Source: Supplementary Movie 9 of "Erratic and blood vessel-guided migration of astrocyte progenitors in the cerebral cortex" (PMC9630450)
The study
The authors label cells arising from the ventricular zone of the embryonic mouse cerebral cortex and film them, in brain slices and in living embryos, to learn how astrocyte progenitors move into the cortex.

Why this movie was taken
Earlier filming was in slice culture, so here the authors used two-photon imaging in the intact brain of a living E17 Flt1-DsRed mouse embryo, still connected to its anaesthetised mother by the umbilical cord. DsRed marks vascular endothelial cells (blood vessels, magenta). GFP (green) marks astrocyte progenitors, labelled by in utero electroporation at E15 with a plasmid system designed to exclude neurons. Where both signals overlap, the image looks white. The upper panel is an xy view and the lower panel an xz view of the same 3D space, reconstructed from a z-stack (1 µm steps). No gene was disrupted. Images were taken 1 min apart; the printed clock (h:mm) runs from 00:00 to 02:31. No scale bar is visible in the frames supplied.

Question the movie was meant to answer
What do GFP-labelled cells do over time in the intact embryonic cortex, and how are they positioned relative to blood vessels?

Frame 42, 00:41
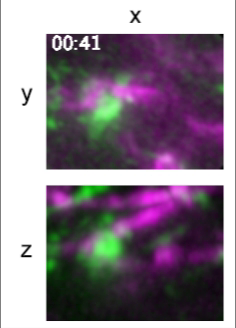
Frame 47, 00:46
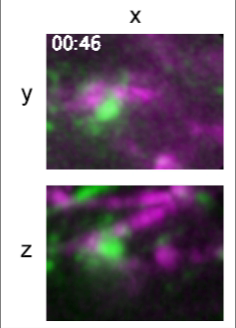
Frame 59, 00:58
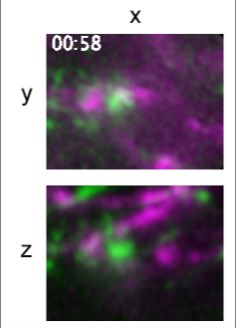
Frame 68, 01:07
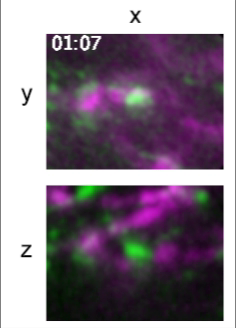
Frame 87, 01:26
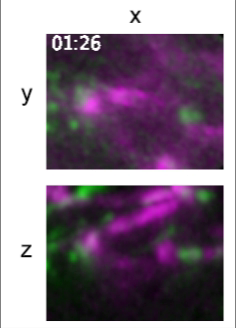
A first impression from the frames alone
A compact cell accelerates after separating from one vessel, runs without a visible leading process, and stops beside the next vessel. Seen: the soma is slow while its process overlaps endothelium (frames 1-47). It then becomes smaller and tapered, passes beneath the slanting vessel, is fastest at about frames 73-79, and halts beside another vessel at similar depth by about frame 91. Known: many migrating neurons and progenitors advance behind a distinct leading process. Inference: this cell may switch modes, from a process-anchored slow phase to a compact, vessel-independent run ended by capture at the next vessel. Vessels would then act as stations rather than continuous tracks. Alternatives are a process too thin or dim to detect, guidance by an unlabelled fibre, or chance stopping near a vessel in vascularised tissue.

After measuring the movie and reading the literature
Fast, shrinking labelled cell splits beside a vessel
In one labelled cell filmed in a living mouse embryo's brain, the cell body shrinks, speeds about 27 µm from one blood vessel to the edge of another, loses over half its fluorescence and separates into two tiny bodies; whether this is a real vessel-to-vessel hop or a failing cell cannot be told from the movie.

What cannot be tested comes first: this is one cell, seen in two projections, with no death or microglial marker. None of five other movies opened repeats the whole sequence. Cause and mechanism are therefore open.

The movie is presented as an in vivo example of an astrocyte progenitor migrating on blood vessels. The first reader saw a compact cell leaving one vessel, running without a leading process and stopping at another. Most of that description holds, with an important omission.

Tracking in both panels gives graded acceleration: 6 µm/h while the cell is elongated at the first vessel, then 20, 44 and 79 µm/h, peaking at 93 µm/h at frame 76, and a stop by about frame 92 after a 27 µm run. The kymograph is smooth and vessels are steady. No process extends more than about 8 µm from the cell centre at the front; the same kind of profile easily detects the process of frames 1-20. A short tapered front and a faint trailing arc exist. The cell clears the slanting vessel by at least 4-7 µm in xz while overlapping it in xy, and stops within about 3 µm of the next segment. A dim capillary along the route is not excluded.

The omission is the fate of the cell. Area falls from 84 to 30 µm² between frames 56 and 76, and GFP normalised to a static fibre falls 53-62% by frame 92. At frames 84-90 it resolves into two bodies about 6 µm apart; neither travels further and one fades.

A failing cell that condenses and breaks up, perhaps carried by an unlabelled phagocyte, is about 40% likely; a live vessel-to-vessel hop about 38%. Microglial carriage over tens of micrometres is documented in zebrafish. Several measurements speak against death: acceleration precedes most GFP loss, GFP does not fall across the split and rises slightly in xz afterwards, and the remaining body brightens. In Movie 10 one compact cell runs and then elongates again, though with a visible bridging process. In Movie 11 one cell rounds and fades.

Fig. 4c shows stills of this cell as vessel-guided migration. The paper reports mode switching and likens its cells to oligodendrocyte precursors that jump between vessels, so the vessel-to-vessel idea is largely there. I found no mention of the shrinkage, GFP loss or split in the passages read. 'Capture' at vessels is untested. The raw 3D stack with microglial and death reporters would decide.

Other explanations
1. Live progenitor hopping between vessels, compact and fast, ending at the second vessel (about 38%). For: starts and ends next to DsRed, directed track, graded stop; the authors report switching between modes and liken the cells to OPCs that 'jump between vessels'; Movie 10 cell is compact then re-elongates. Against: GFP loss and splitting; Movie 10's cell has a visible bridging process. 'Capture' is untested: n = 1, vascular tissue, and 51% of 168 migrating progenitors in slices were vessel-guided.
2. Continuous vessel-guided migration as the authors label it, along a dim capillary (about 10%). For: small gaps; faint DsRed haze near the path not excluded. Against: xz gap in frames 56-68 and xy gap in frames 79-86.
3. Cell division (about 8%). For: rounding precedes separation; summed GFP is conserved across the split. Against: earlier loss of over half the GFP, bodies only about 5 µm, one fades.
4. Artefact of drift, splice, bleaching or projection (about 4%). Drift 0.7 px or less, continuous kymograph, static controls. A process dimmer than about 10-15 grey levels or an unlabelled radial fibre fits every reading.

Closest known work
PMC9630450 (opened, source, nearest): same cell, and the same idea of progenitors moving on and between vessels and switching modes. Left as new: the measured speed profile, the compact off-vessel stretch, the GFP loss and the split in this one cell.
Tsai et al. OPC paper, known only through the source's description ('short leading process... sometimes jump between vessels'); the id I tried, PMC5472053, was not in the open collection, so unread.
PMC9674339 (opened): zebrafish microglia carry phagosomes with dead neurons along branches; similar length and speed range; different species and cargo, and microglia were labelled there.
PMC4328143, PMC9337749 (abstracts only): amoeboid and bleb motility in other cells. PMC12563554 (abstract only): vessel-guided neuronal migration. My searches found no paper on this sequence in an astrocyte progenitor; they cover titles and abstracts of open papers only.

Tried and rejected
Drift and splice: rejected by phase correlation and kymograph. Bleaching: rejected by static green controls. Tracker steps at frames 93-120 come from swapping between the two bodies, so speeds after frame 92 were discarded. First leading-process profile used a post-run background contaminated by the arrived cell; redone with a pre-run background. R/G ratio as an autofluorescence test: inconclusive, DsRed vessels overlap the bodies in xz. Could not be run: 3D vessel distance (projections only), stop site against randomised vessels (one cell), speed against vessel distance across many cells, death and microglial markers.

